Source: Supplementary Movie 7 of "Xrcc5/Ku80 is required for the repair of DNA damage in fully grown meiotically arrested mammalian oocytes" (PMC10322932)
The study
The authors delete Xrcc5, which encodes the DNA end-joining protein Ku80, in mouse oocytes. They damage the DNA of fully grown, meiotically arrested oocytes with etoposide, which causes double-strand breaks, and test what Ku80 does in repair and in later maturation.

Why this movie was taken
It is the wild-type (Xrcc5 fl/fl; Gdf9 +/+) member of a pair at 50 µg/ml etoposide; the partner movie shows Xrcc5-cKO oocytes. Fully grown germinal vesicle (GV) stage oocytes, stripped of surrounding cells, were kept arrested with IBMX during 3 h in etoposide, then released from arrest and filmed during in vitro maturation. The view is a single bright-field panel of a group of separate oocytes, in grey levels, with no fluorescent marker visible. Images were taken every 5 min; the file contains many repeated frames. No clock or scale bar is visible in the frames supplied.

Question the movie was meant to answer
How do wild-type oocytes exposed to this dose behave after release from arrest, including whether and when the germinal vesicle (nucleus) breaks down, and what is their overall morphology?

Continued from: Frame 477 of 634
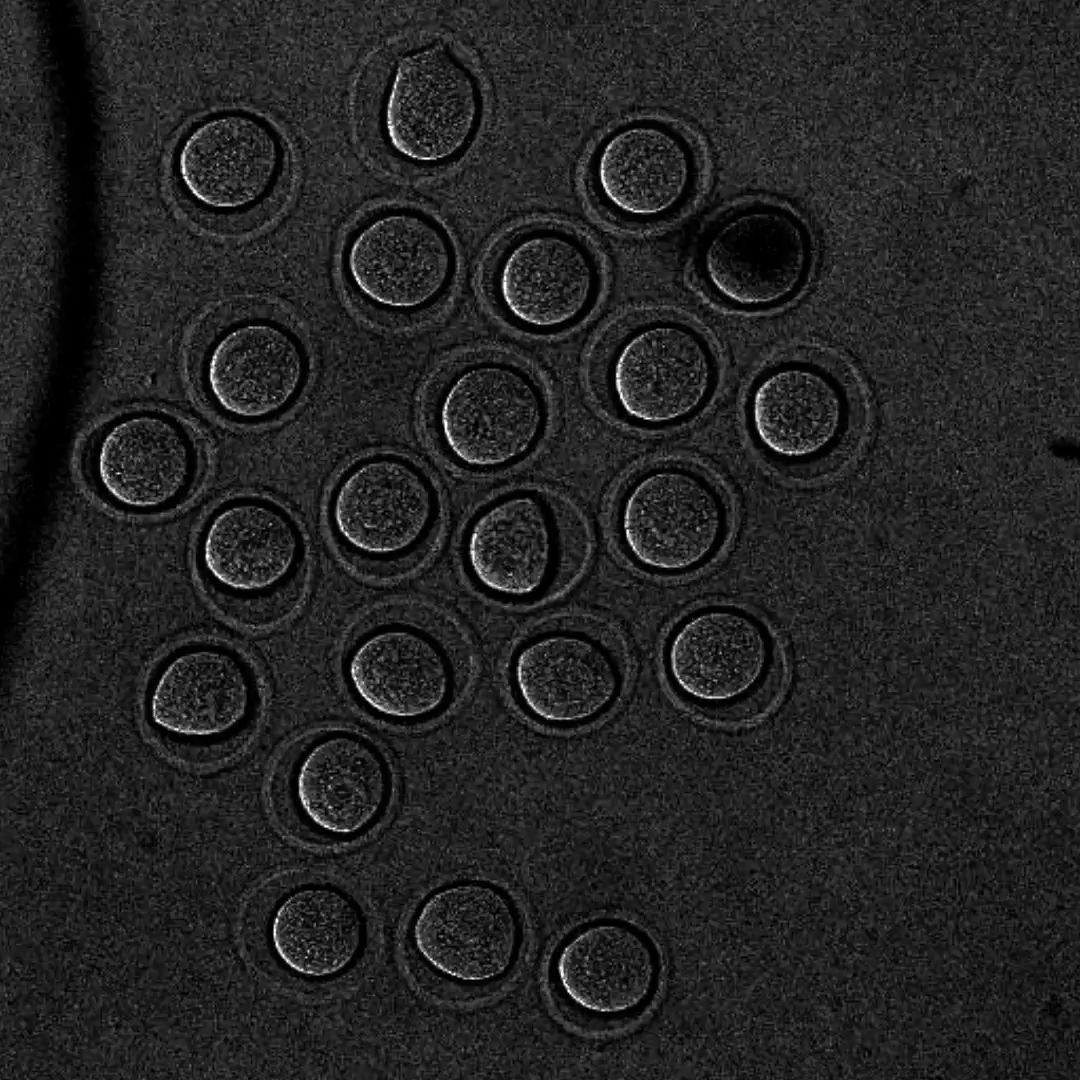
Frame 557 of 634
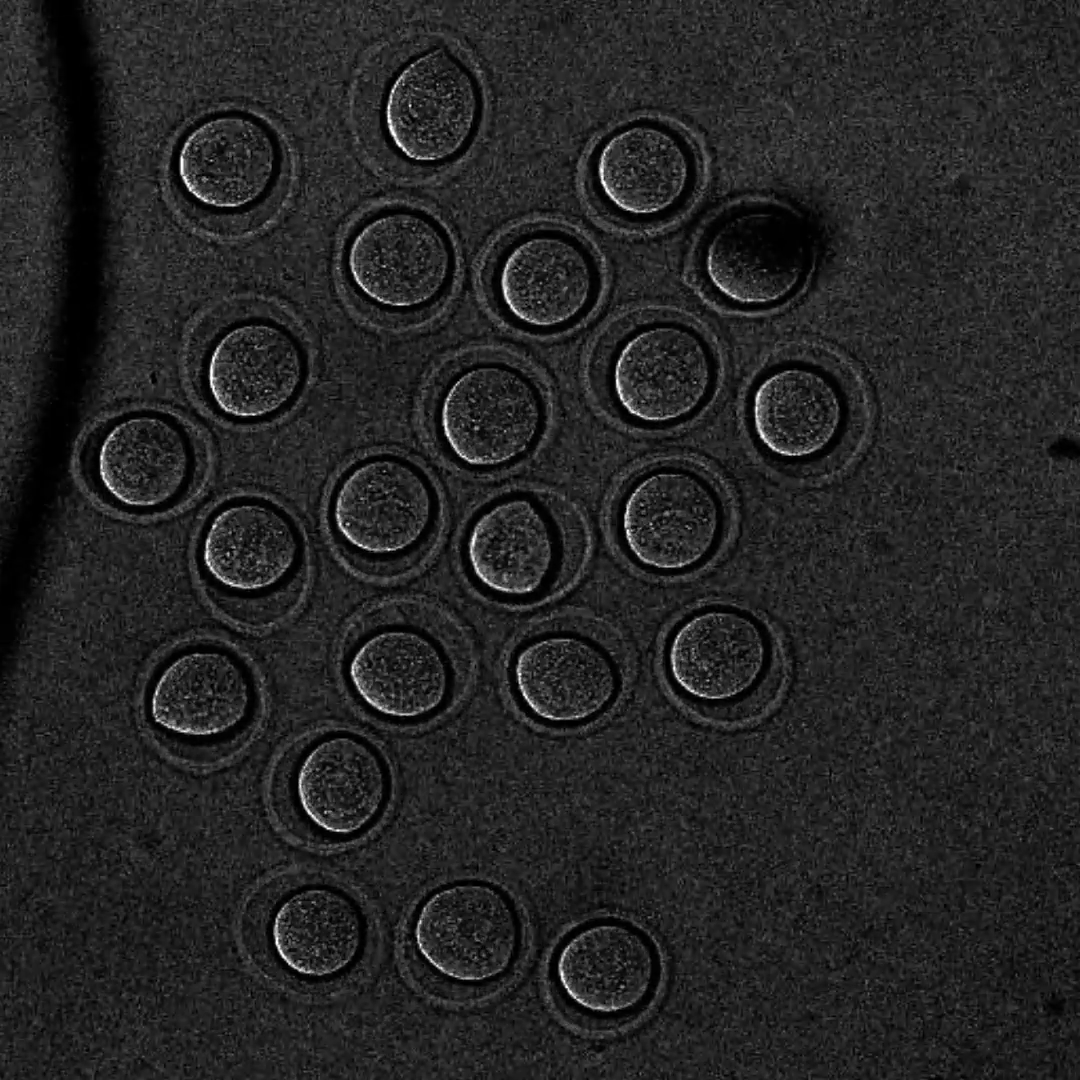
The oocytes stay undivided, and at nearly 11 hours of filming this begins to look like more than normal waiting. No perivitelline space gains a polar body, and no nucleolus-like spot convincingly returns, so the probable state is prolonged meiosis I after nuclear breakdown. By this time about four of 12 untreated wild-type oocytes in the same study have extruded a polar body, against none of 23 here. A checkpoint restraining APC/C would explain the stall, but chromosomes are invisible, so anaphase that failed to complete polar body extrusion would look the same. If etoposide is the cause, having Ku80 does not ensure timely division at this dose.

The cortices are settling. The flat, two-pointed upper end of the topmost cell resolves into a teardrop with a single tip, and the middle cell of the lowest row rounds slightly, while the off-centre cell remains D-shaped. Untreated oocytes also rounded up at this stage, so the cortex seems to follow its normal course although division does not. Steady volumes and smooth outlines argue against overt death. The upper-right oocyte is also intact: the shadow shifts off its edge, supporting an out-of-focus object rather than cytoplasmic darkening.

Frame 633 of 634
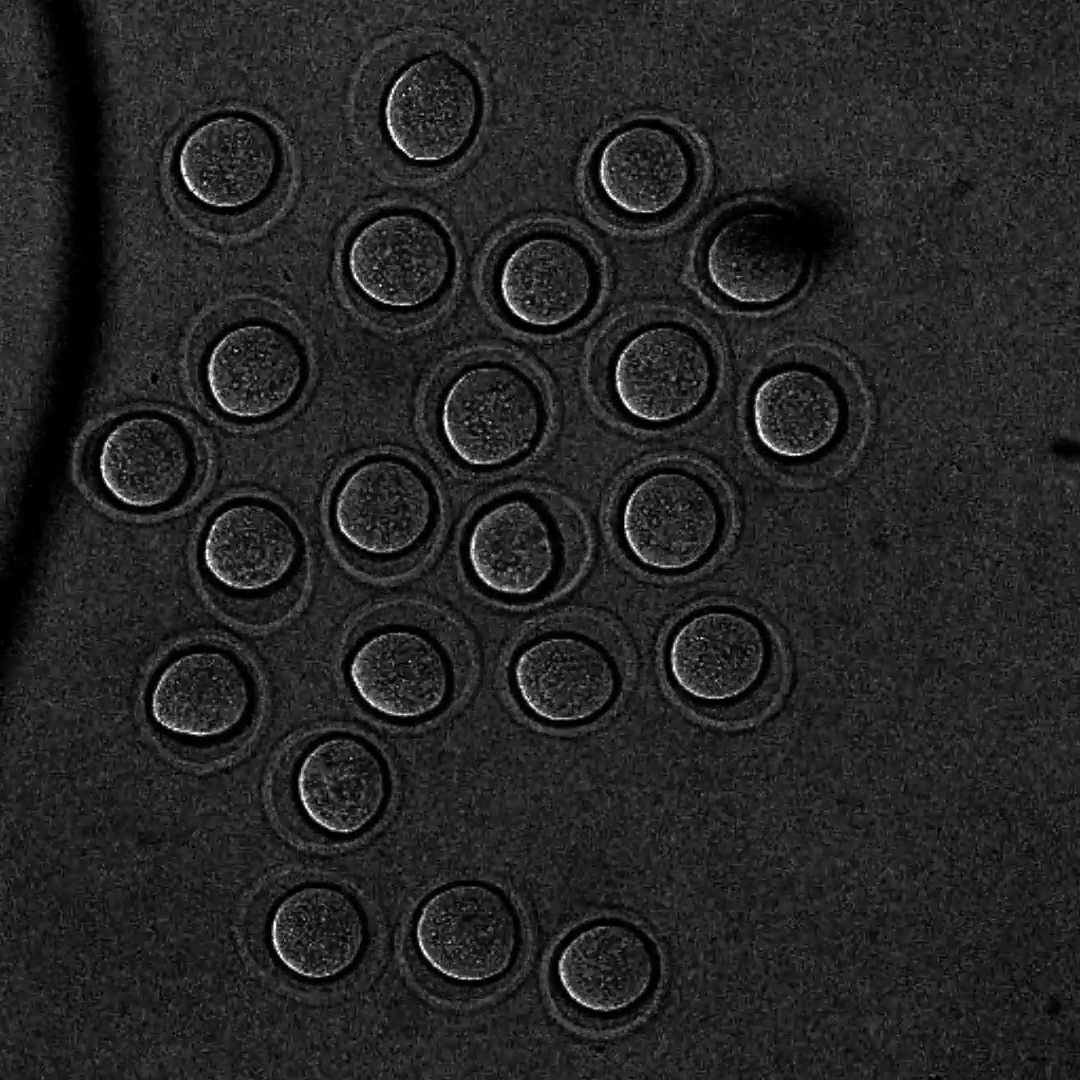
The oocytes end the movie intact but undivided, probably stalled in meiosis I after nearly all underwent germinal vesicle breakdown. No perivitelline space shows a polar body and no nucleolus-like spot returns convincingly, a little over 12 hours after filming began and about 11 hours after most nuclei broke down. At the same time seven or eight of 12 untreated wild-type oocytes in the same study have polar bodies, against none of 23 here, so this is a block or a strong delay rather than ordinary lateness. The damage did not stop meiotic entry in these Ku80-positive cells, but it probably did hinder the first division. Spindle-checkpoint restraint of APC/C remains the likeliest cause, since etoposide blocks polar body extrusion this way in other work (PMC4659839). Bright-field cannot show whether the breaks were repaired or chromosomes separated.

The cortex still relaxes slowly: the topmost cell's tip blunts, and the off-centre cell loses some sharpness at its corners while staying asymmetric. That softening, with nearly steady cell size and no fragmentation, fits living cells under reversible cortical forces. Whether losing Ku80 changes either step needs the cKO partner.

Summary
Fully grown mouse oocytes wait in prophase I while high cAMP keeps CDK1-cyclin B off. After IBMX removal, CDK1 normally activates, the germinal vesicle and nucleolus disassemble, and a spindle forms before polar body extrusion. The file holds about 149 distinct images; at 5 min each it covers about 12.3 hours from the start of filming, so frames 33, 63, 109, 399 and 633 fall near 40 min, 75 min, 2.2 h, 7.8 h and 12.3 h.

Most of the 23 oocytes held a nucleolus-like spot through frame 33. About half had lost it by frame 45 and all but four by frame 63, suggesting asynchronous germinal vesicle breakdown, typically near 55 min. Two more lost it by frame 109. The two smallest kept it much longer: one until about frame 277 (5.4 h), the other until about frame 345 (6.8 h). From about frames 300–340 several oocytes showed a granule-bounded inner domain, probably organelles around the spindle. No polar body was seen by frame 633. The cells therefore probably stalled in meiosis I, and none fragmented. The "angular" and "topmost" oocytes in the notes are the same cell.

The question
After this etoposide dose, nearly all wild-type oocytes appear to undergo germinal vesicle breakdown, mainly across frames 33–63 (compare frames 1, 45, 63, 109 and 399). The evidence is loss of the nucleolus-like spot, because the envelope is not resolved. In the study's untreated wild-type movie, all 12 oocytes lose the spot between about frames 27 and 57, typically near 45–50 min. The main wave is thus little delayed, given that the lag from release to filming is unknown; four stragglers here are later than any untreated cell. Normal timing of breakdown after DNA damage agrees with earlier work (PMC4659839).

Division differs more. By frame 633, seven or eight of 12 untreated oocytes have a polar body, against none of 23 here. None is evident at the same dose in the cKO partner, or in 15 wild-type oocytes given 5 µg/ml and followed to 13 h. This supports a block or strong delay in meiosis I after etoposide, as reported through the spindle assembly checkpoint (PMC4659839, PMC4667640), though these are single movies. Most oocytes stay intact and rounded; a few become angular or flattened, as untreated ones also do. The movie does not show DNA repair, spindle or chromosome state, or why division fails.

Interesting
First, the two latest oocytes to lose their spots were the two smallest of the 23 (frames 109–399), about 82 and 84 against a median near 90 in arbitrary diameter units. Limited CDK1-cyclin B or a stronger checkpoint could explain this. The link is tentative with two cells. Measuring diameter against breakdown time, with and without etoposide and with ATM or CHK1 inhibitors, would test it.

Second, the topmost oocyte repeatedly changed shape: hollow at frame 1, nearly smooth at 109, hollow again by 269, flat-topped with two points at 477, rounder at 633. Untreated oocytes show similar hollows, some with a clear bleb inside the zona, and go on to divide, so this probably reflects a normally softened cortex rather than etoposide. Actin and membrane imaging with myosin inhibition would separate bleb pressure from local pulling.

Third, both late oocytes became about 3–6% wider in the hours after losing their spots (frames 281–430), while most others narrowed by about 2%. In the lowest-row cell the widening came and went, so focus or edge effects are possible. Several oocytes also shifted inside their zonae between frames 109 and 399, by up to about 7% of a diameter. Volume regulation by GLYT1 is known to switch on when meiotic arrest is released (PMC5429605) and could contribute. Three-dimensional volume imaging with GLYT1 inhibition would test it.

